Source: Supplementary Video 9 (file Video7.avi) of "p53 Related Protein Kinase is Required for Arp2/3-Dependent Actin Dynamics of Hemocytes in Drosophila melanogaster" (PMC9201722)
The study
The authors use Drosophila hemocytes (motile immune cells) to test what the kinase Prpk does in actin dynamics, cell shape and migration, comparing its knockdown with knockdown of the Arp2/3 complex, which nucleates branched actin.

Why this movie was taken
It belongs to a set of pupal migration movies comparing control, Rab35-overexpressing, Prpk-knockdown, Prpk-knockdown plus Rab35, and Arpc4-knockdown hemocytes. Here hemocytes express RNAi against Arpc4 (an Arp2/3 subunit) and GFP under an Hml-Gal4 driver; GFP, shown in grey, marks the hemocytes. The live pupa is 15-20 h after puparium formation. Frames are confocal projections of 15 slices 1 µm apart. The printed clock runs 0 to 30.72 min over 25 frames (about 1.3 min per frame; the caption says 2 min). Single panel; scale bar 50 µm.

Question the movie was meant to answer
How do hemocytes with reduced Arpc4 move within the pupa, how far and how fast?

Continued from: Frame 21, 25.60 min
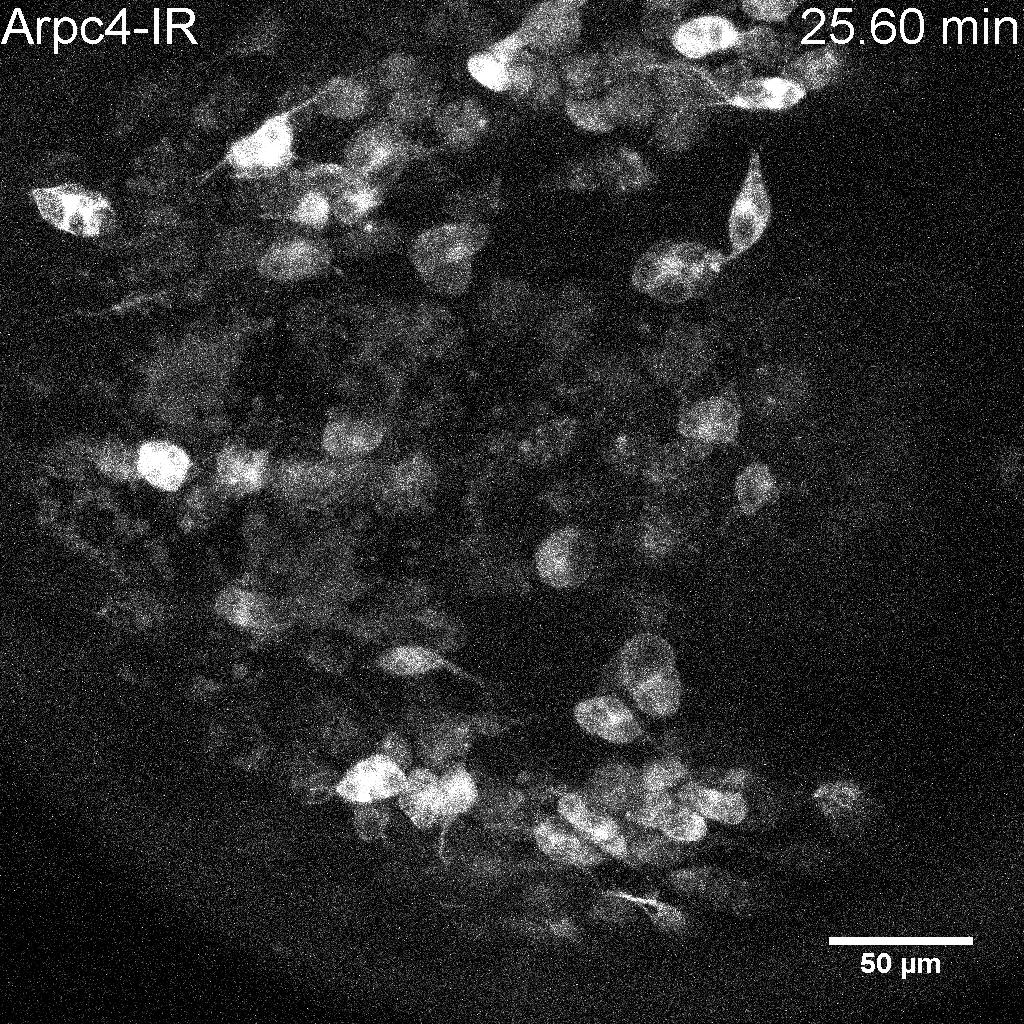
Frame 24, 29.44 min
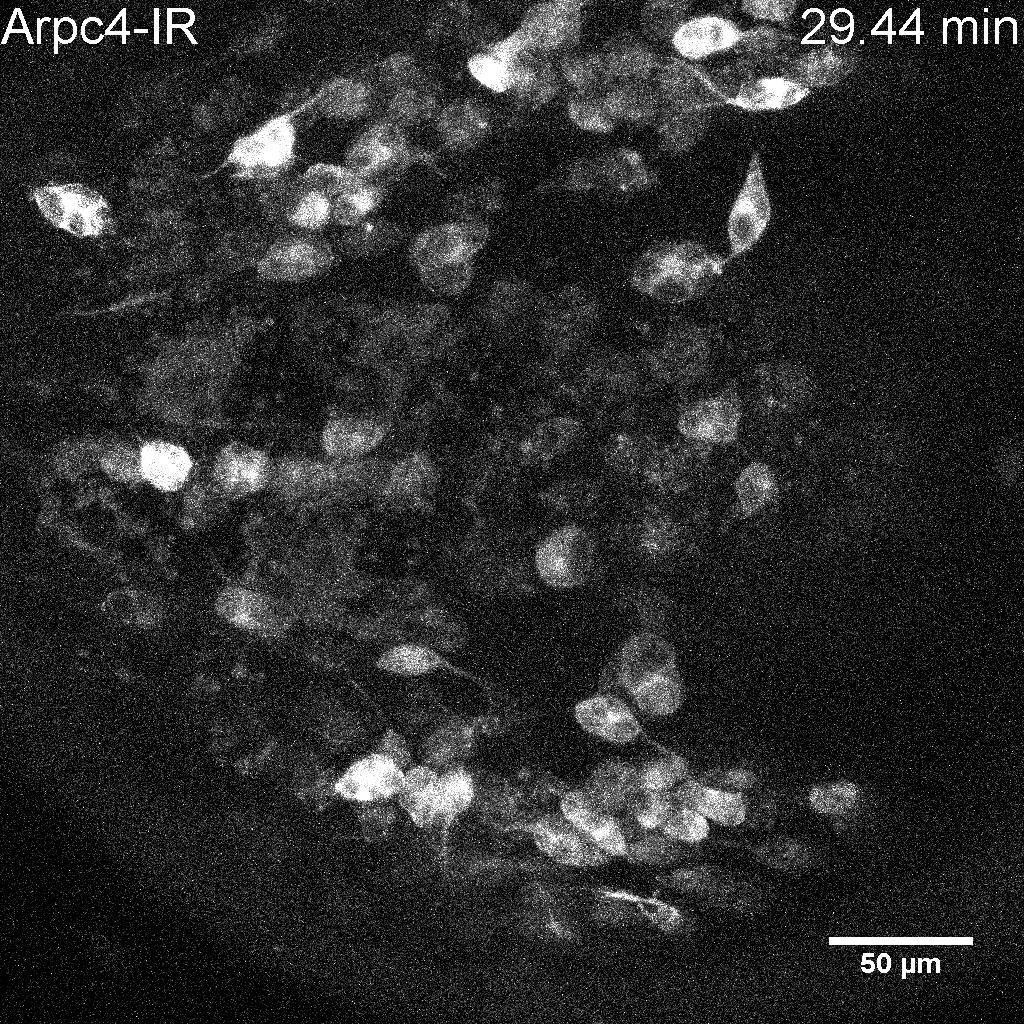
The hemocytes maintain or rebuild thin processes, while nearly all bodies stay within about 1-2 µm of their places. The teardrop cell's tether is visible again by 26.88 min and clearly spans the gap to the lower cluster by 29.44 min, along its old path. Regrowth is possible, but so rapid a return along the same line suggests that it never detached and only faded or left the imaged depth, so it could still act as an anchor.

The isolated hemocyte beside the lower cluster regains a smoother outline by about 28 min without advancing, but its lost bright half does not return and a faint skirt persists along its lower side. That lasting dimness fits a change in depth or the departure of an overlapping bright cell better than a brief spread that was undone.

The right-hand cell of the bright pair straightens and lengthens its underside process by a few µm, and the process of the right-hand small hemocyte beneath the lower cluster stays long and bright. The spindle above the pair keeps its long filament and inches about 1 µm farther away from it, becoming more teardrop-shaped, so this filament trails rather than leads. Actin assembly thus probably continues, but as narrow protrusions that produce little travel.

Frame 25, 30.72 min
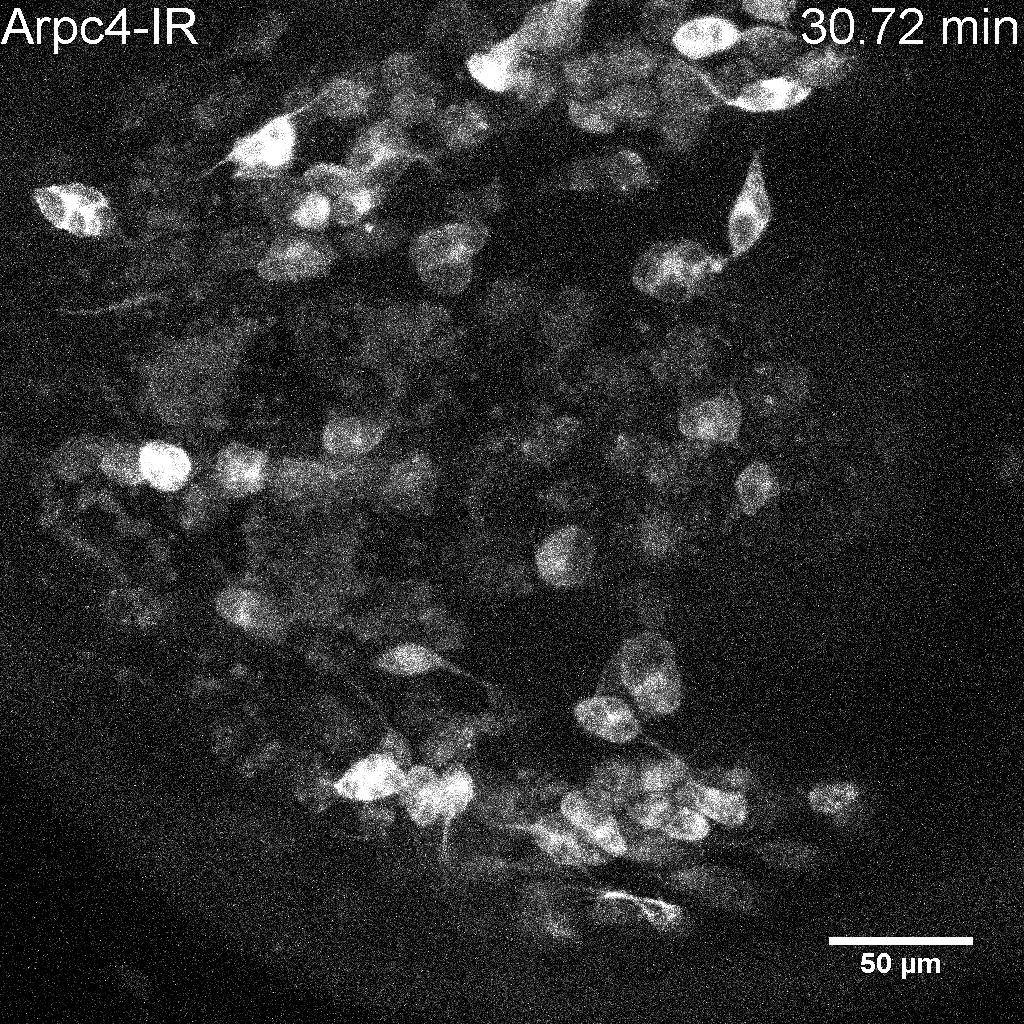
The hemocytes end the movie still anchored. Over this last 1.3 min, no body moves measurably, and the changes in thin processes are barely larger than flicker. The brightest upper-left hemocyte keeps its opposing processes, the right-hand cell of the bright pair keeps its underside process, and the right-hand small hemocyte beneath the lower cluster keeps a process nearly 20 µm long. The bipolar cell still touches its neighbour in projection. The teardrop cell's tether remains along its old path, which favours a lasting attachment over repeated regrowth.

Across about 31 min, most hemocytes stay within 1-3 µm of their starting positions, much of it common tissue drift, so their own net speed is near 0.05 µm/min. The main exceptions are the brightest round cell, which crept about 6 µm relative to the tissue before stopping, and the spindle above the bright pair, which slid about 4 µm away from its long filament. With Arp2/3 depleted, probably, Arp2/3-independent actin assembly and contraction still remodel processes but give too little traction for travel. Crowding or strong adhesion could also contribute, and attributing the stillness to Arpc4 loss requires the control movie.

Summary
In other work, control macrophages in prepupae crawl behind broad lamellipodia (PMC8714073), built by Arp2/3-nucleated branched actin. Here, GFP-marked hemocytes expressing Arpc4 RNAi kept remodelling thin processes for about 31 min but scarcely travelled. At 0 min many were rounded, spindle-shaped or teardrop-shaped, shapes that also occur in the companion control movie. By 3.84 min the far-left hemocyte had withdrawn its taper with its body in place. Between 5 and 8 min the brightest round cell and the isolated cell beside the lower cluster pushed out faint, sheet-like flaps; the first condensed into a small protrusion and the second was soon lost. A short spike on the bright pair came and went by 11.52 min, and several other processes collapsed by 19.20 min. Others grew and lasted: a spindle at the edge of the upper cluster built one about 30 µm long, and the brightest upper-left hemocyte held opposing processes to 30.72 min. The brightest round cell shows the clearest sustained displacement, and it stopped when its front protrusion disappeared. Probably, unbranched actin assembly and actomyosin contraction still drive extension and retraction, but narrow processes give too little traction to move the body. Neither actin nor remaining Arpc4 was imaged.

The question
The movie answers it partly. Hemocytes with reduced Arpc4 mostly reshape in place: after removing about 1.6 µm of common tissue drift, tracked bodies shift by a median of about 1.5 µm in 28 min, roughly 0.05 µm/min, and very few exceed 5 µm. The brightest round cell moves about 7 µm in all, or 6 µm relative to the tissue, averaging about 0.25 µm/min until it stops near 24 min. The spindle above the bright pair slides about 4 µm away from its own long filament. If the caption's 2-min interval is right, speeds are lower still. In the companion control movie, over 28 min and handled the same way, hemocytes shift by a median of about 7 µm, and about 70% of those that could be followed exceed 5 µm. So Arpc4-knockdown cells travel several-fold less, which supports a migration defect. It is one pupa of each kind, crowded control tracks are less certain, and movement in depth is hidden. Loss of Arp2/3 need not stop every cell: Arp3-deficient fibroblasts on flat surfaces keep much of their speed (PMC7882613), so the pupal surroundings may matter.

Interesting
1. The bipolar hemocyte's lower end meets a rounded neighbour by 10.24 min, and a bright spot stays there through 30.72 min. It could be an adhesion, a swollen process tip or early engulfment. I am fairly sure of the apposition, unsure of true contact. Unprojected stacks with two-colour membrane and adhesion markers would test it.

2. Opposing processes grow on the brightest upper-left hemocyte while its body stays still, one reaching a faint round neighbour from about 19 min. This suggests balanced pulling or lost polarity. The shape is clear; tension is a guess. Laser-cutting one process and watching for recoil would test it, and knocking down formin or Ena as well would show what builds the processes.

3. The brightest round cell spreads a faint flap at about 5 min, crawls slowly toward that side, and stops when its protrusion is gone. This could be residual Arp2/3 in an incompletely depleted cell. I am fairly sure of the order, unsure of the cause, and it is one cell. F-actin and Arp2/3 reporters with a stronger knockdown would decide. The isolated cell's change near 24 min is less informative, because its bright half vanishes in one frame and never returns, as a change in depth would do.

